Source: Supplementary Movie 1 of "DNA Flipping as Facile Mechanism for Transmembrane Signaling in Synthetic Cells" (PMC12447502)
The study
The authors make giant unilamellar lipid vesicles (GUVs) as simple synthetic cells, with no living material. They add single-stranded DNA carrying a cholesterol anchor (Chol-ssDNA) from outside, where it attaches to the outer membrane leaflet, and test how this DNA behaves at the membrane.

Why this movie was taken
It is a real-time confocal recording of single vesicles. Green shows a dye-labelled ssDNA reporter, complementary to part of the Chol-ssDNA, that was enclosed in the vesicles; the Chol-ssDNA itself is not the labelled strand. In the matching figure the vesicles are DOPC, the reporter is Atto565-labelled (1 µM), Chol-ssDNA is 0.5 µM, and an unlabelled scavenger strand outside binds leaked reporter; these details are assumed to apply here. One image panel beside a text panel. Printed clock 00:00 to 03:34, read as min:s; whether zero is the moment of Chol-ssDNA addition is not stated. Frame interval not given. Scale bar 20 µm.

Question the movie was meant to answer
Does the distribution of reporter fluorescence in a vesicle change over time in the presence of Chol-ssDNA, and if so, where and how fast?

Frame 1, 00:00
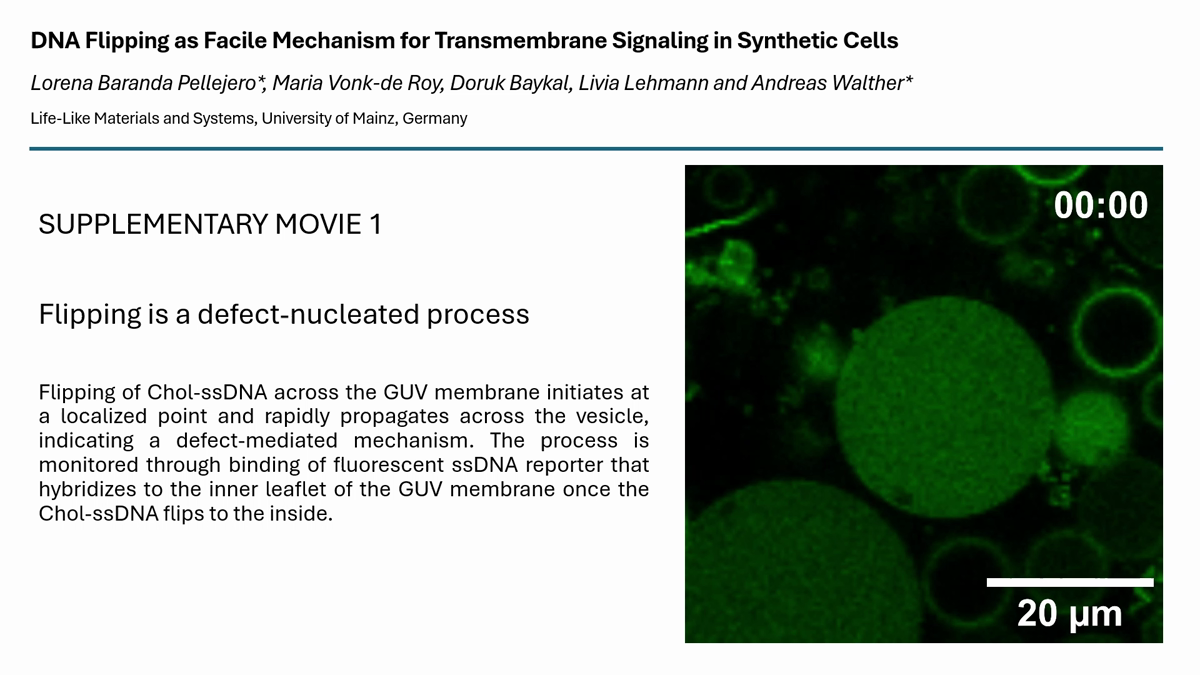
These giant vesicles are stripped-down synthetic cells: a lipid bilayer, assumed to be DOPC, encloses a labelled ssDNA reporter. Chol-ssDNA added outside inserts its cholesterol into the outer leaflet, leaving its charged strand in the surrounding solution. The complementary reporter is also charged, so an intact bilayer should keep the two apart. If Chol-ssDNA reaches the inner leaflet, it can capture reporter from the lumen, turning a transmembrane event into a visible shift from lumen to membrane. The experiment asks whether, where and how fast that shift happens. The unlabelled scavenger should keep leaked reporter from binding the outer leaflet, which matters because confocal imaging cannot tell the two leaflets apart.

The central vesicle, about 26 µm across, is still in the unbound state: its reporter fills the lumen evenly with no bright rim, so little has hybridised at the membrane. The large vesicle beside it and the small one touching it also have filled lumens. Several neighbours instead have bright rims around dark lumens, as expected if their reporter has already been captured, though some could also have leaked. The vesicles are therefore out of step, which suggests that each changes state on its own schedule, probably after a rare local event.

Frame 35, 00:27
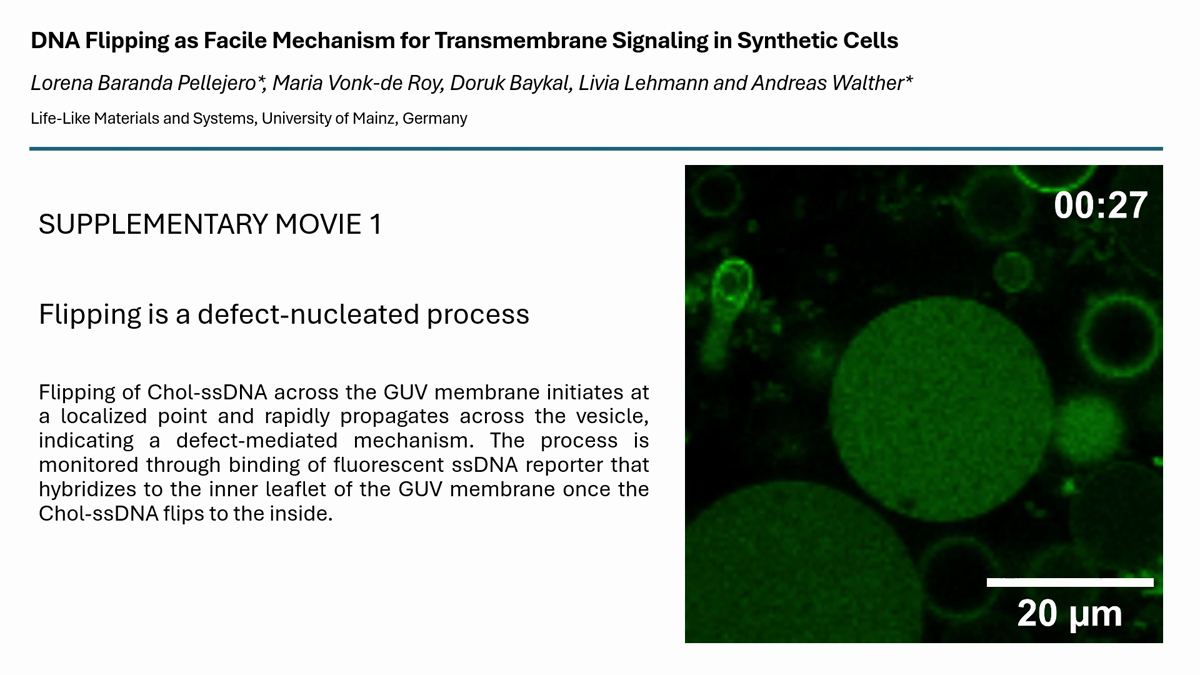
The central vesicle is still waiting: over these 27 s its reporter fills the lumen evenly at about the same brightness, with no bright rim or bright patch at the membrane. That is informative because a short DNA strand in water would typically cross a lumen this size in about a second or less. The reporter has therefore probably met the inner leaflet many times without finding enough Chol-ssDNA to bind visibly. The slow step is more likely moving the charged strand through the bilayer's oily core than reporter reaching the membrane. The steady lumen also argues against a large, lasting pore that would let reporter escape.

The large neighbour and the small touching vesicle also remain filled, while vesicles with rims keep them, so no clear switch occurred. A small dark inclusion near the central vesicle's edge excludes reporter and is probably a nested vesicle; it was already present at 00:00. The surrounding lipid tubes and small vesicles merely drift or change focus.

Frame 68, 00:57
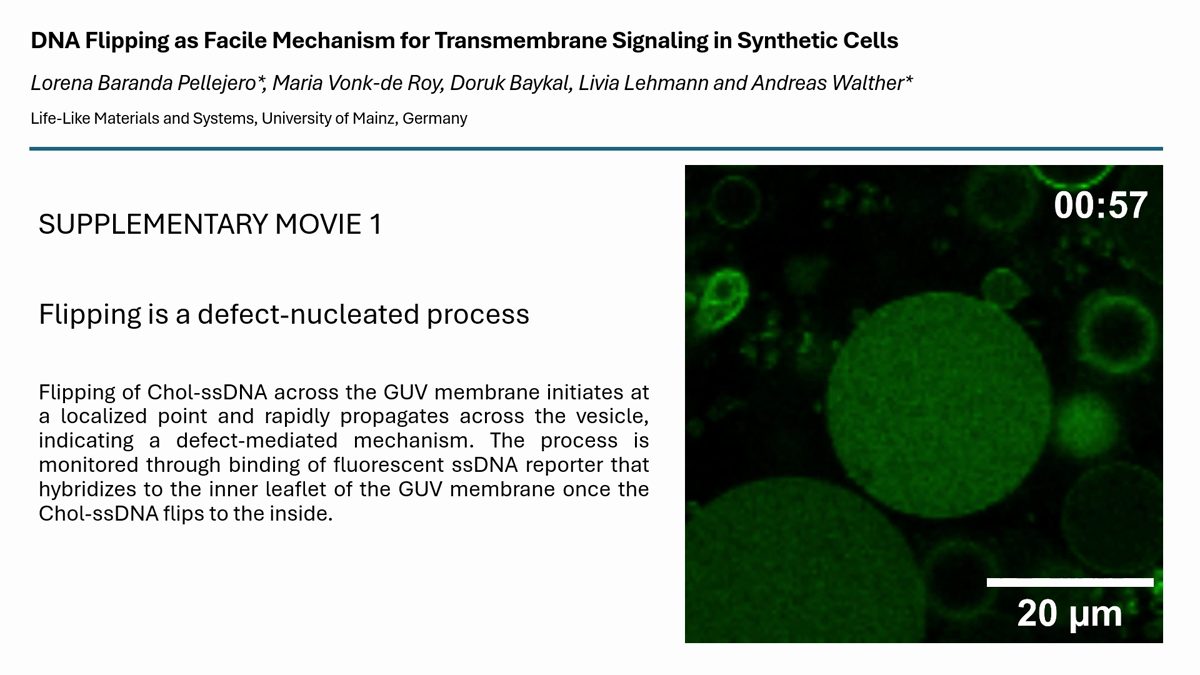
The central vesicle is still in its unbound state almost a minute into the recording: reporter fills the lumen evenly at similar brightness, and no rim or bright patch has formed. This bears on mechanism. If Chol-ssDNA were crossing steadily, strand by strand, a rim should build up gradually. Assuming 1 µM reporter, capturing even a tenth of it on the inner leaflet should give a visible rim, because the membrane would concentrate roughly half a million strands into a thin shell. Slower crossing could still be hidden against the bright lumen, but the long wait fits better with a rare triggering event.

A small rimmed vesicle has drifted up against the central one, yet no bright patch or loss of reporter appears at the contact, so touching has not visibly triggered capture so far. The large neighbour stays filled too. The dark inclusion fades around 00:45-00:52 but is clear again by 00:57, having slid a few micrometres along the membrane toward the side facing the large neighbour. It still excludes reporter, as expected of a nested vesicle moving in and out of the focal plane.

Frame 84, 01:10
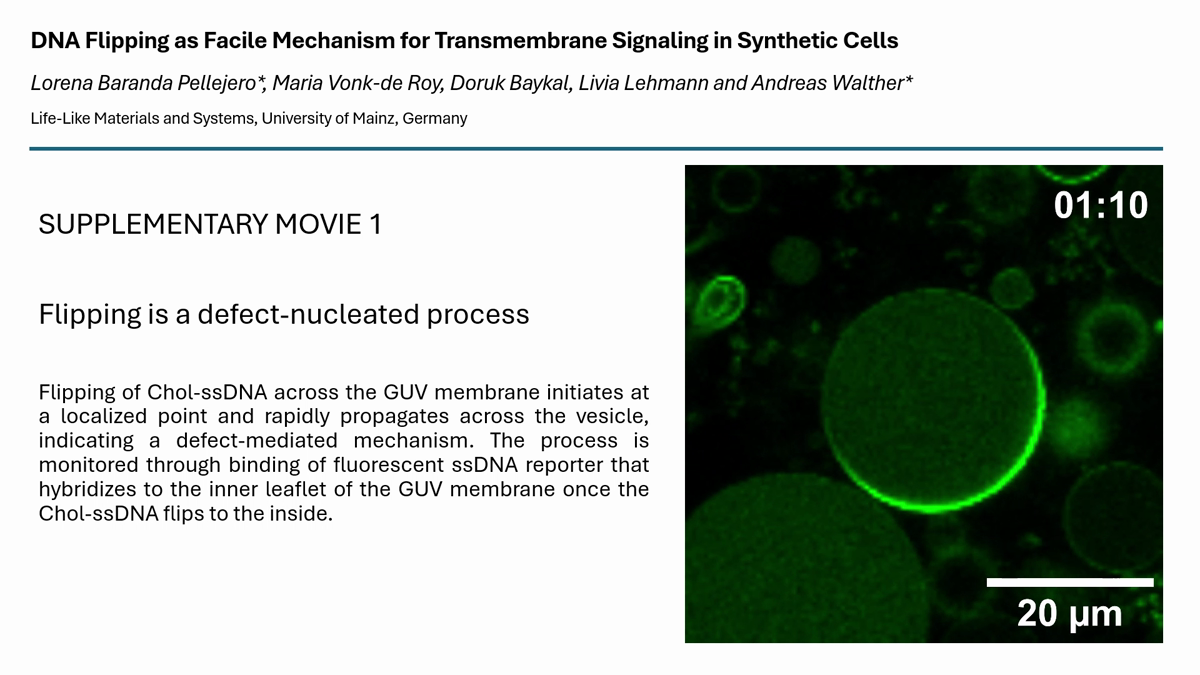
The central vesicle has switched: Chol-ssDNA has probably broken through to its inner leaflet at one place and is capturing reporter there. Its membrane was unmarked at 01:00, but by 01:03 a faint arc about 10 µm long appears. It starts on a stretch of membrane with no visible contact, about 10 µm from the nearest in-focus neighbour, so contact in this plane did not obviously trigger it. By 01:10 the arc covers roughly half the outline, brightest around where it began and fading toward its ends. Because reporter mixes across the lumen within about a second, this lopsidedness must reflect where its binding partner is. Each end advances at about 4 µm/s at first, then about 2 µm/s. Such slowing is expected of anchored strands diffusing from a local source, though flipping itself could also spread.

The lumen falls to about 60% of its starting signal while the large neighbour hardly changes, so bleaching is unlikely. At 01:03 it is slightly dimmer beside the arc than on the far side, as expected if reporter drains toward that membrane; within a few seconds mixing hides this. Some could also leak through the defect and bind outside near it, but scavenger should limit this. The vesicle keeps its size and outline, so any opening has not ruptured it.

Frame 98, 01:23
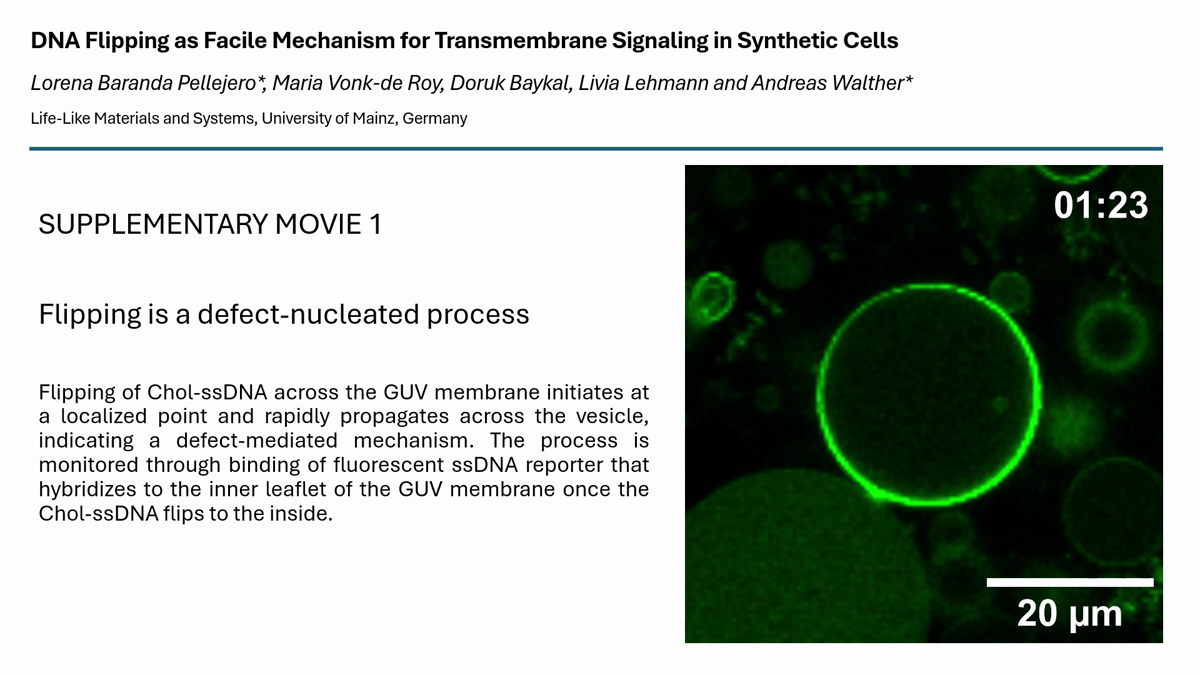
The inner leaflet of the central vesicle now carries captured reporter all the way round, about 20 s after the first arc appeared. The two ends of the arc advanced around both flanks and met on the side opposite the start, which stayed faintest at 01:17 and had joined a closed, still uneven ring by 01:21-01:23. This order supports a single entry site rather than crossing everywhere at once. Spreading at this pace and slowing on the way would fit diffusion from one spot at about 8 µm²/s, a rough estimate. Published values for DOPC lipids range from about 1 to 9 µm²/s depending on method (PMC7322398), so lateral diffusion could explain the spread if the anchored strands move as fast as the quickest lipids; propagating flipping remains possible.

The lumen has meanwhile dropped to about a quarter of its starting signal, suggesting enough Chol-ssDNA entered to bind most of the reporter. Some leakage cannot be excluded, but the strengthening rim shows that capture accounts for much of the loss. The large neighbour, which has drifted almost into contact, remains filled and rimless, so the switch stays confined to one membrane. A bright spot has just appeared where the two nearly meet, probably a small bud or trapped membrane. A small inclusion inside now looks brighter than the depleted lumen, probably a nested vesicle holding or binding reporter.

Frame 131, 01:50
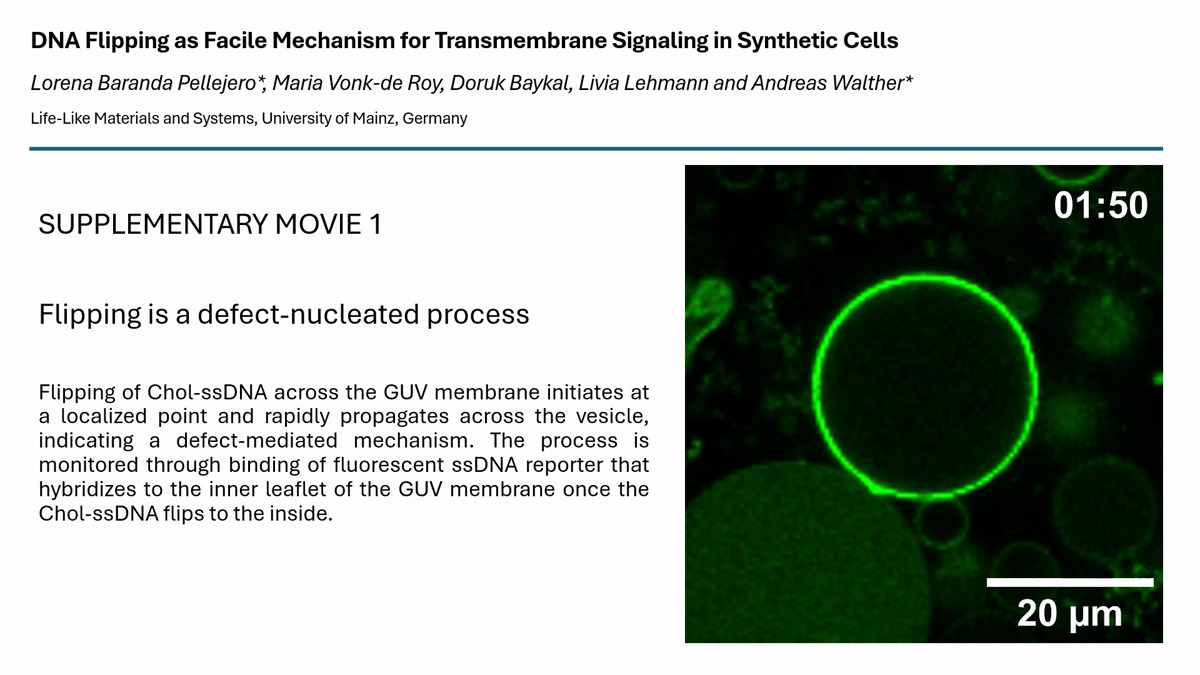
The central vesicle is now evening out its captured reporter, probably because the cholesterol-anchored duplexes diffuse within the fluid bilayer. The side opposite the entry point, last to join the ring and still faintest at 01:23, catches up by about 01:37, while the entry flank dims over the same seconds. Gain on one side with loss on the other is what bound strands moving sideways would produce. The lumen still held about a quarter of its starting signal at 01:23 and falls to about a sixth by 01:50, so fresh capture also adds reporter.

The entry flank then keeps dimming and by 01:50 looks fainter than the opposite side. Diffusion can equalise the membrane but should not reverse the gradient. The small filled vesicle beside this flank, and a rimmed one nearby, blur and fade over the same period, so the extra dimming is probably optical; the small vesicle's own state can no longer be judged.

The rim persists, and the vesicle stays round and similar in size, so whatever let DNA through did not destroy the membrane. The large neighbour, now in contact, remains filled and rimless, so proximity has not passed the switch on. The bright spot near their contact persists. The inner inclusion has disappeared, probably by leaving the focal plane.

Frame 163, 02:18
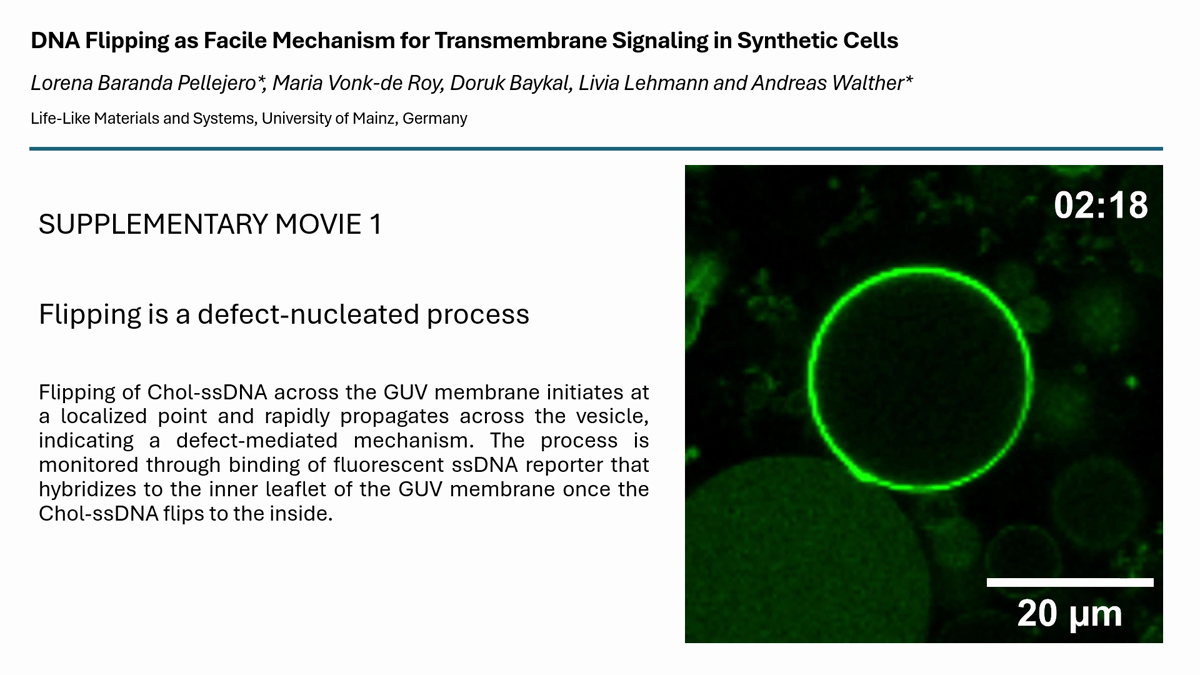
The central vesicle is close to a plateau: its captured reporter stays on the membrane, its lumen dims only slightly further, and its size and round outline hold from 01:50 to 02:18. Reporter does not visibly return to the lumen, so the balance strongly favours binding, although individual strands could detach and be recaptured unseen. With little free reporter left, the readout can no longer show whether Chol-ssDNA is still crossing or whether the defect has resealed. At the assumed 1 µM, this lumen would have held roughly six million strands, so if most were captured, a similar number of Chol-ssDNA strands must have become accessible to them.

The flank where capture began now looks clearly thinner and dimmer, at roughly two thirds of the opposite side. Lateral diffusion should prevent a lasting deficit there, and small vesicles beside this flank remain blurred, so the difference is probably optical rather than a loss of bound reporter at the entry site.

The large neighbour keeps its filled, rimless lumen about 75 s after the central vesicle began to switch, consistent with each membrane having to nucleate its own event. Small vesicles nearby only drift or change focus.

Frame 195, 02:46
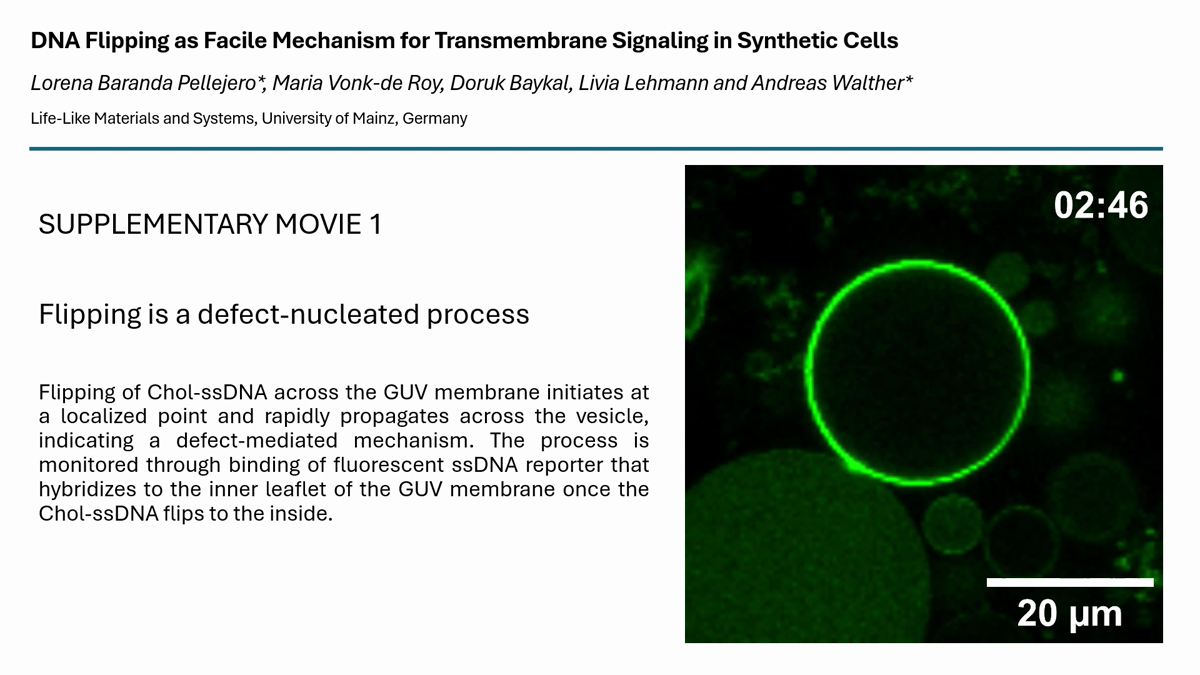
The central vesicle stays in its switched state: captured reporter remains on the membrane, the lumen stays nearly dark, and size and outline hold for another 28 s. Any continuing leak is not visibly stripping reporter from the rim or deflating the vesicle. The flank where capture began is still the dimmer side.

The bright spot near the large neighbour fades around 02:32-02:35 and returns by 02:46, as expected of a small bud or trapped membrane moving through the focal plane. It is therefore not a fixed patch of extra capture.

The large neighbour remains filled and rimless over 100 s after the switch began next to it. This fits independent triggering, though one unswitched vesicle cannot prove it. A small vesicle below their contact sharpens from a blurred disc and by about 02:32 shows a faint rim around a still-filled lumen; it has probably come into focus with that rim already present, but early capture is possible.

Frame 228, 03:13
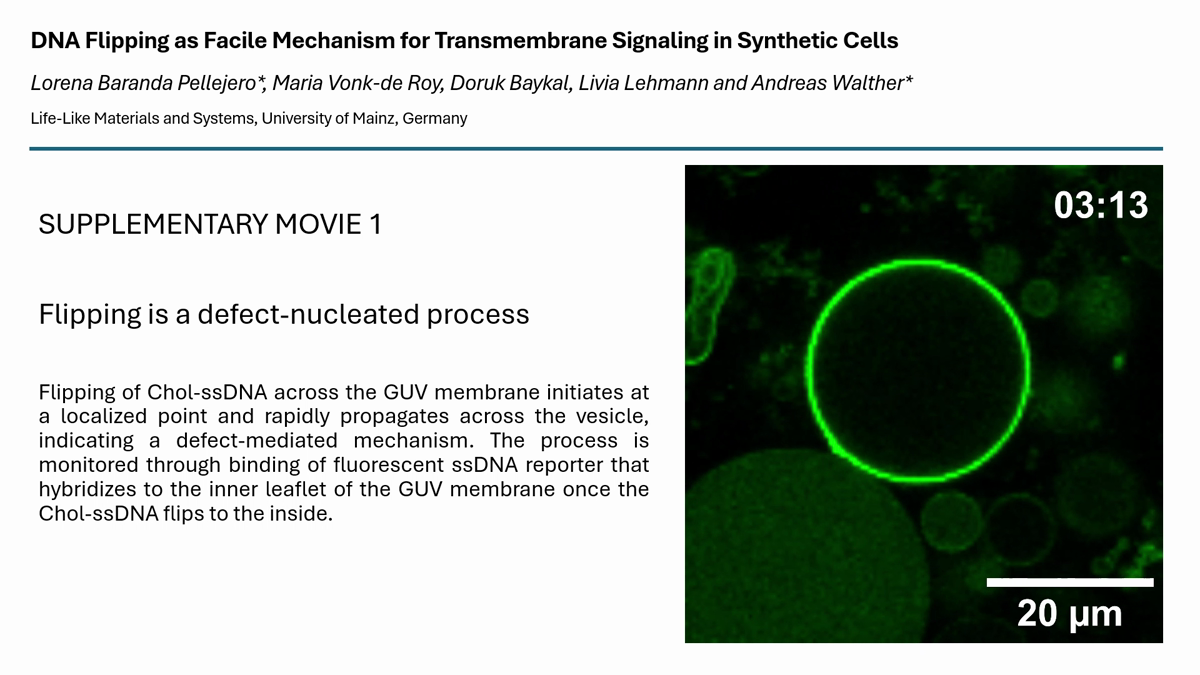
The central vesicle holds its switched state for another 27 s: its reporter stays on the membrane, its lumen stays nearly dark, and its round outline does not shrink. The large neighbour is still filled and rimless about 130 s after the switch began beside it.

The small vesicle below their contact keeps its faint rim and filled lumen without visible progress. The central ring closed in about 20 s. This vesicle is roughly a quarter as wide, with about four times more membrane per unit volume, so a comparable burst of entry should have emptied its lumen sooner. The early stage of such a switch, which I allowed for at 02:46, now looks unlikely; limited or slow Chol-ssDNA entry, or weak outer binding, remains possible.

The spot near the contact fades around 02:54-02:58 and returns slightly shifted, supporting a mobile bud or trapped membrane. An elongated, rimmed vesicle drifts into view enclosing a smaller compartment; its shape implies spare membrane, but its switching history is unseen.

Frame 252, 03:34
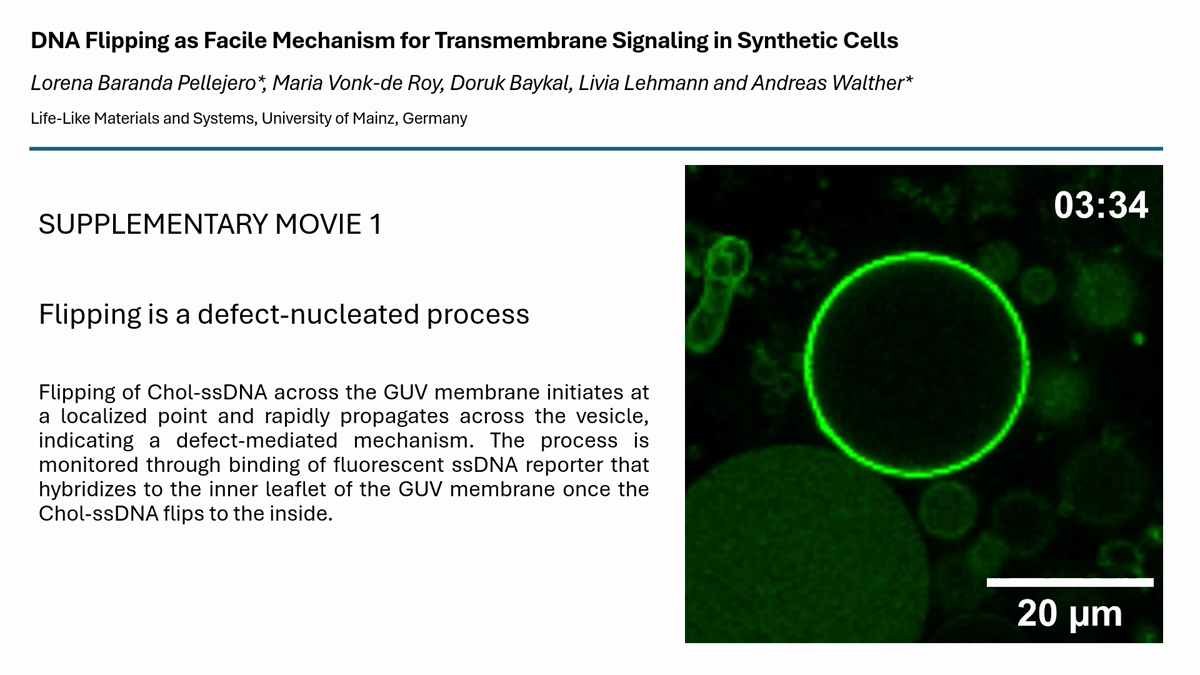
The central vesicle ends the recording still switched: about 150 s after capture began, its reporter remains on the membrane, its lumen keeps only about a tenth of its starting signal, and its round outline has not shrunk. The switch therefore outlasts its roughly 20 s spread many times over. The flank where capture began has brightened again and nearly matches the opposite side. With so little free reporter left, fresh capture could hardly supply that, so its earlier dimness was probably optical. The large neighbour is still filled and rimless, and the small vesicle below their contact keeps its faint rim and filled lumen, so neither visibly switches during the movie.

The elongated vesicle changes from a curved outline to a straighter, pin-like shape with a rounded head. This probably reflects thermal bending or rotation of a floppy membrane with area to spare, rather than reporter capture.

Overall, the central vesicle waited at least a minute, then captured reporter from one side. That supports the authors' defect-nucleated reading, but the defect itself is never seen, and although diffusion of crossed strands could account for the pace of spread, the movie cannot exclude propagating flipping. One complete switch also cannot establish how often such events occur.

